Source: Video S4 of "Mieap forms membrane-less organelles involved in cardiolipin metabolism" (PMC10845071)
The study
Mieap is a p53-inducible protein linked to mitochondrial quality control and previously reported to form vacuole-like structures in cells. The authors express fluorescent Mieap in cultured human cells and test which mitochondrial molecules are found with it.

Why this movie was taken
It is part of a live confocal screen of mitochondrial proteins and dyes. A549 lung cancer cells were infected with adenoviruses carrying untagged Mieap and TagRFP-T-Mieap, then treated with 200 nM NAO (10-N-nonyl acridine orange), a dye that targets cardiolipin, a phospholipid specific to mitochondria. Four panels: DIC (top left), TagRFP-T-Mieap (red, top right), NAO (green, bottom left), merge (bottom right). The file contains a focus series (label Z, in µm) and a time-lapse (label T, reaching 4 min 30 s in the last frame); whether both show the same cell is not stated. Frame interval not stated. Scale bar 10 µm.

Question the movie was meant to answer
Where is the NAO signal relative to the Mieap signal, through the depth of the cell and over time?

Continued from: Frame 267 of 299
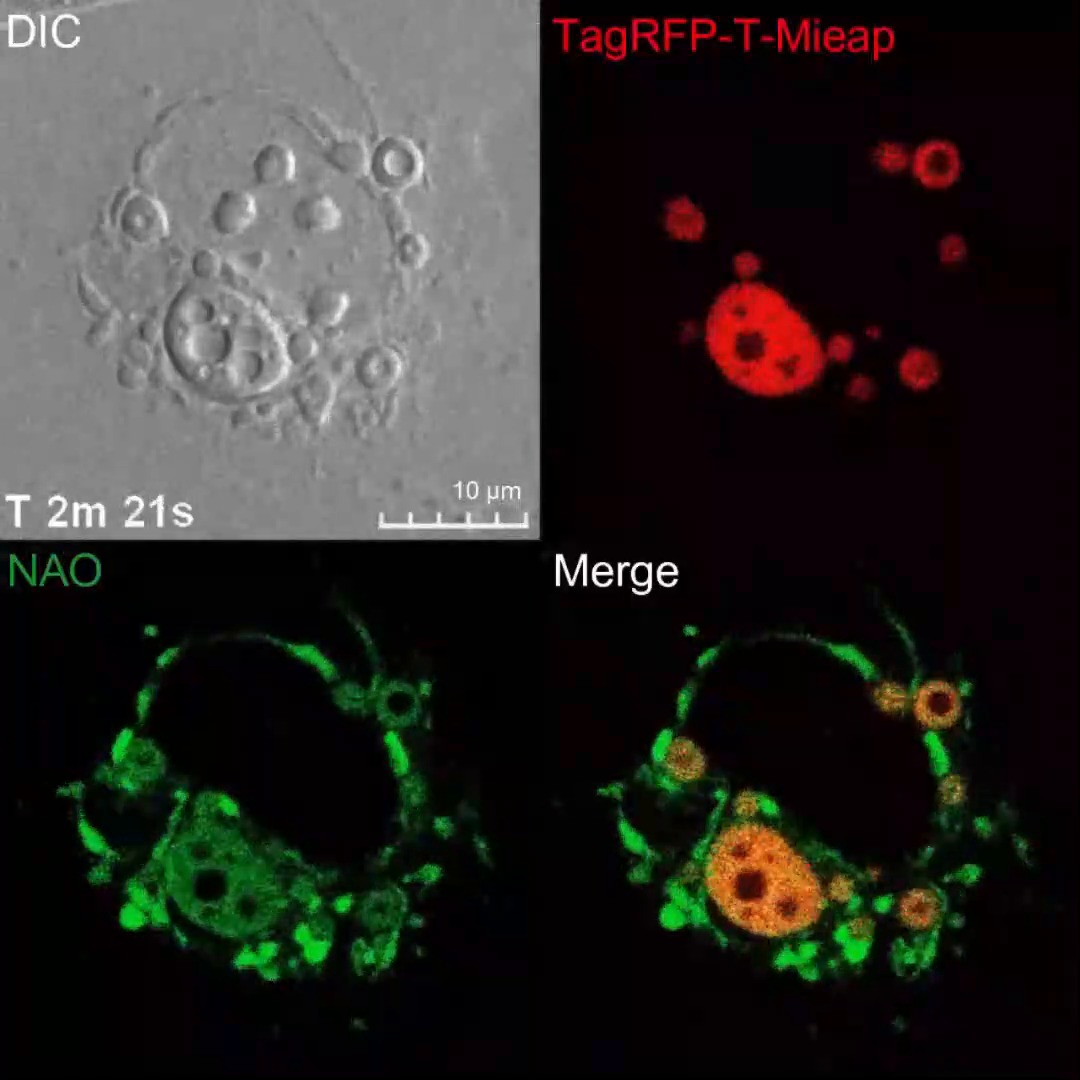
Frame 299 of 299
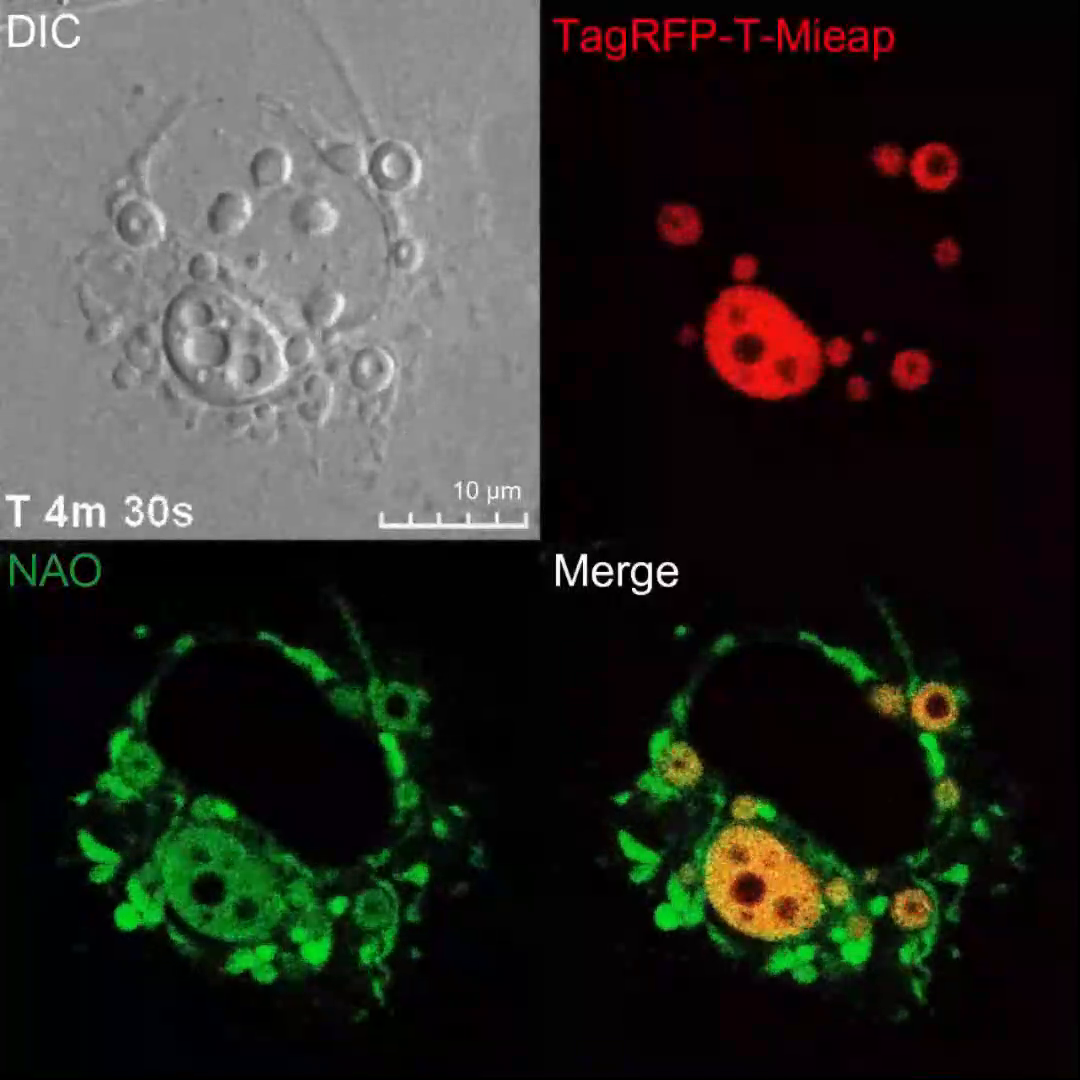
The Mieap bodies keep their arrangement to 4 min 30 s, with no visible fusion or exchange with mitochondria, so their association with NAO outlasts the movement around them. The large body retains its ovoid outline and main pockets. Two small bodies now show central pockets in Mieap, but DIC already showed inner rings there, so slight focus drift probably revealed existing cavities.

NAO rises relative to Mieap: in the large body their ratio climbs by about a quarter since 2 min 21 s, while Mieap barely changes. NAO also rises by about a quarter outside the bodies, so mitochondria are not visibly losing dye to them. Continued dye entry or a detection change explains this more simply than cardiolipin delivery.

Nearby mitochondria continue to reshape: an outlying rod broadens into a wedge, and the curved profile beside one small body lengthens into a tail. The thin link along the far nuclear border breaks as the nuclear outline fades there in DIC, so focus drift rather than transport may explain it.

Overall, Mieap and NAO share a dense, pocketed phase, with brighter mitochondria against its surface; how the NAO-binding material entered, and whether a mitochondrial membrane surrounds the bodies, remain unseen.

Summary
Overproduced Mieap gathers into rounded cytoplasmic bodies, from about 1 µm to 9 µm across, beside the nucleus of A549 cells. Each is a dense phase carrying Mieap and weaker, grainy NAO signal; many enclose pockets that exclude both. Brighter NAO-labelled rods and threads, probably mitochondria, crowd around them without detectable Mieap.

One focus series, shown twice, reveals this in depth rather than time: first whole (frames 25–96), then the same sections enlarged about 1.5 times (frames 121–192). NAO appears once the section enters the bodies, and large pockets open and close as enclosed cavities. Both signals are lost below the bodies because the plane leaves them.

The time-lapse, probably of another cell, runs from 0 (frame 232) through 2 min 21 s (frame 267) to 4 min 30 s (frame 299). The bodies keep their shapes, main pockets and NAO without visible fusion. Nearby mitochondria reshape, partly confounded by focus drift: one thread separates from its rod and another stays against a small body. None visibly merges with a body. NAO rises late relative to Mieap, but it rises outside the bodies too, so this is not evidence of transfer from mitochondria.

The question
The movie answers the location question clearly for well-focused planes. NAO lies inside the Mieap bodies, in the same phase and avoiding the same pockets (frames 48, 83, 134–174). It is not perfectly even: relative to Mieap it falls by about a third from the outer layer to the core of the larger body (frames 150–168). It is also bright in surrounding mitochondria that lack detectable Mieap. Colocalization persists for 4 min 30 s (frames 232, 267, 299). Grazing planes at the top and base cannot settle the caps (frames 25, 96, 121, 192).

It only partly answers whether this signal is cardiolipin. Bleed-through is unlikely: small bodies have dim Mieap but clear NAO, and in a companion movie of the study comparable TagRFP-T-Mieap bodies show no green-channel signal beside SYBR Green I or a mitochondrial AcGFP1 marker. In companion 3D views NAO does not appear in Δ275-mutant Mieap bodies, so the dye does not enter every Mieap body. But NAO also binds phosphatidylglycerol (PMC9961436), so other lipids remain possible. How the lipid arrives is not shown. Companion movies also place outer-membrane TOMM20 and the cardiolipin-pathway enzyme TAMM41 around Mieap bodies, so "beside mitochondria" here does not exclude a body enclosed by mitochondrial membrane.

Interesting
1. The bodies hold round pockets of many sizes (frames 150, 168), and even a small body can be a shell around one (frames 232, 299). They could be dilute fluid or a second condensed phase. Earlier electron microscopy of Mieap-induced structures in A549 cells found osmium-positive bodies holding clear vesicles of various sizes (PMC3022033), which fits lipid-rich material with pockets. Their existence is certain, their content unknown. Refractive-index imaging and diffusible fluorescent tracers would test this.

2. NAO relative to Mieap varies, both within and between bodies. It is higher in the outer layer, and small bodies can have a half to a third of the Mieap of large ones but similar NAO (frames 141, 168). Lipid content may vary with position, age or size; unresolved pockets, dye entry and blur are alternatives. Confidence is moderate. Deconvolved ratio measurements, following bodies from formation, longer staining, and a second cardiolipin probe or cardiolipin synthase knockdown would help.

3. The large body stays ovoid against an apparently indented nucleus, and neighbouring small bodies do not fuse in 4 min 30 s (frames 232–299). The dense phase may be viscous, gel-like or mechanically confined, perhaps by a surrounding membrane. Stability is clear, its cause is a guess. FRAP inside whole and half-bleached bodies, an outer-membrane marker with NAO, and induced contact between bodies would distinguish these.

